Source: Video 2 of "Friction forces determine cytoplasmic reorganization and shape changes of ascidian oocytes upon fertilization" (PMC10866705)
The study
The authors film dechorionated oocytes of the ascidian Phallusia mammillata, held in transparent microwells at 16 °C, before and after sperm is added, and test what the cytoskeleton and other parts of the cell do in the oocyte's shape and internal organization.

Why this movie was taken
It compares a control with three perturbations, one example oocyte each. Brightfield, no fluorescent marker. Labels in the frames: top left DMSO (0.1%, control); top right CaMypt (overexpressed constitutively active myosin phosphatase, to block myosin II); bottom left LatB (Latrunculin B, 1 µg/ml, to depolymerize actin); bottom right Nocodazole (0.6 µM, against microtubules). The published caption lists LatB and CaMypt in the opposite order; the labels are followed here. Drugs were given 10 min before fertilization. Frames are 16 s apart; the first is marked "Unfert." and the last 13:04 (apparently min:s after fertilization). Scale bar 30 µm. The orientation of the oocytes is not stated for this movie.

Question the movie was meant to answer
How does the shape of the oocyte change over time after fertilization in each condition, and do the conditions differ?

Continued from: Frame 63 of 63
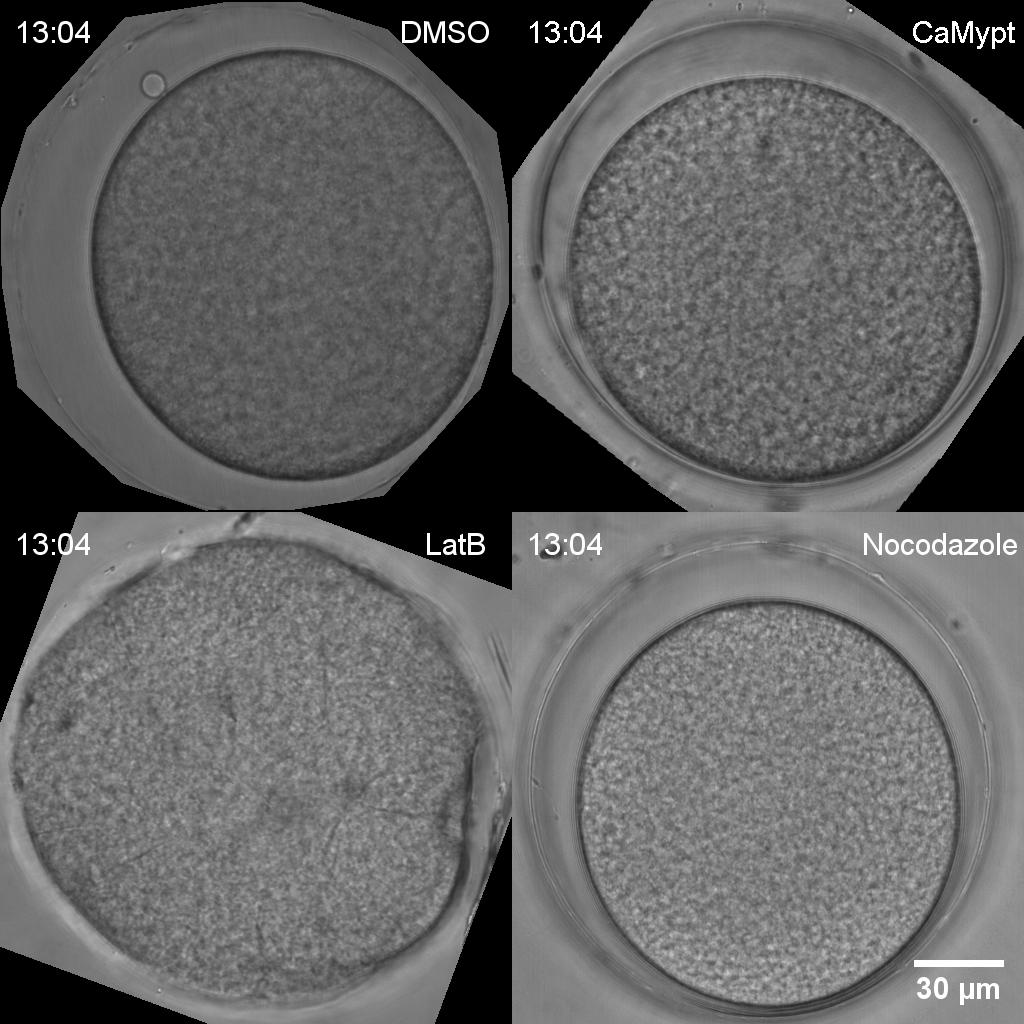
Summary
Fertilization restarts meiosis and sets off an actomyosin contraction that, in other work, gathers cortex and myoplasm vegetally (PMC8884010). The control oocyte went from about 6% longer than wide at rest to 12 to 13% around 00:48 to 01:04, relaxed, then from 03:28 focused its contraction into a blunt bulge, the contraction pole, with dark material inside. A bud roughly opposite became a polar body by 06:56. The pole was taken back around 09:20, the cell lengthened slightly again (about 12% near 10:40), and by 13:04 it was nearly round.

The nocodazole oocyte followed the same early course, reaching 12% at 01:04 and 3% at 01:52, and formed a pole at its wall-facing end by 03:12. From about 03:44 the opposite, animal side bulged, became a necked protrusion by 08:16 and was resorbed by 09:20. That side sharpened briefly at 11:12. No polar body appeared.

The CaMypt oocyte made only transient surface lobes, from about 01:20 to 03:28, and an apparent failed polar body. The LatB oocyte never formed a pole, but broadened after 03:44, dented after 08:16 and was creased by 13:04.

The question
The conditions differ, and the movie answers partly. The control deforms, makes a pole and rounds again (frames 12, 22, 45, 63). Nocodazole still makes a pole, at the end the movie labels (frames 20 and 38), but adds a large protrusion opposite it, which accounts for its 26% elongation at 08:16 (frame 45). CaMypt stays nearly round apart from lobes (frame 15), and LatB lacks organized contraction, ending wrinkled (frame 63). This fits pole formation needing actin filaments and myosin activity but not drug-sensitive microtubules, which seem needed to finish a polar body. One oocyte per condition, image rotation and contact with well walls limit timing and size comparisons.

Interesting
First, the nocodazole protrusion grows at the animal side while the control buds its polar body, then collapses. Chromosomes may drive the cortex outward without a spindle, as the cortical cap protrudes in nocodazole-treated mouse eggs (PMC3179692). I am fairly confident that it is not the contraction pole, less so of the mechanism. DNA, actin and RhoA or Cdc42 reporters would test whether a cap forms over unsegregated chromosomes.

Second, the CaMypt lobes form opposite the probable spindle region, near where a vegetal pole would start and at about the time the control and nocodazole cells contract. They could be blebs from weak membrane–cortex attachment, or a feeble pole attempt by residual myosin. I am moderately confident that they are blebs. Membrane and actin markers, with varied CaMypt dose, would separate these.

Third, the LatB outline grows by roughly 10 to 15% between 03:44 and 08:16, then creases. An actin-poor cortex may let the cell flatten, while microtubules or residual actin pull locally. The spreading is fairly clear; its cause is uncertain, and focus may contribute. Side-view imaging, sperm DNA and tubulin labels, and LatB plus nocodazole would test this.

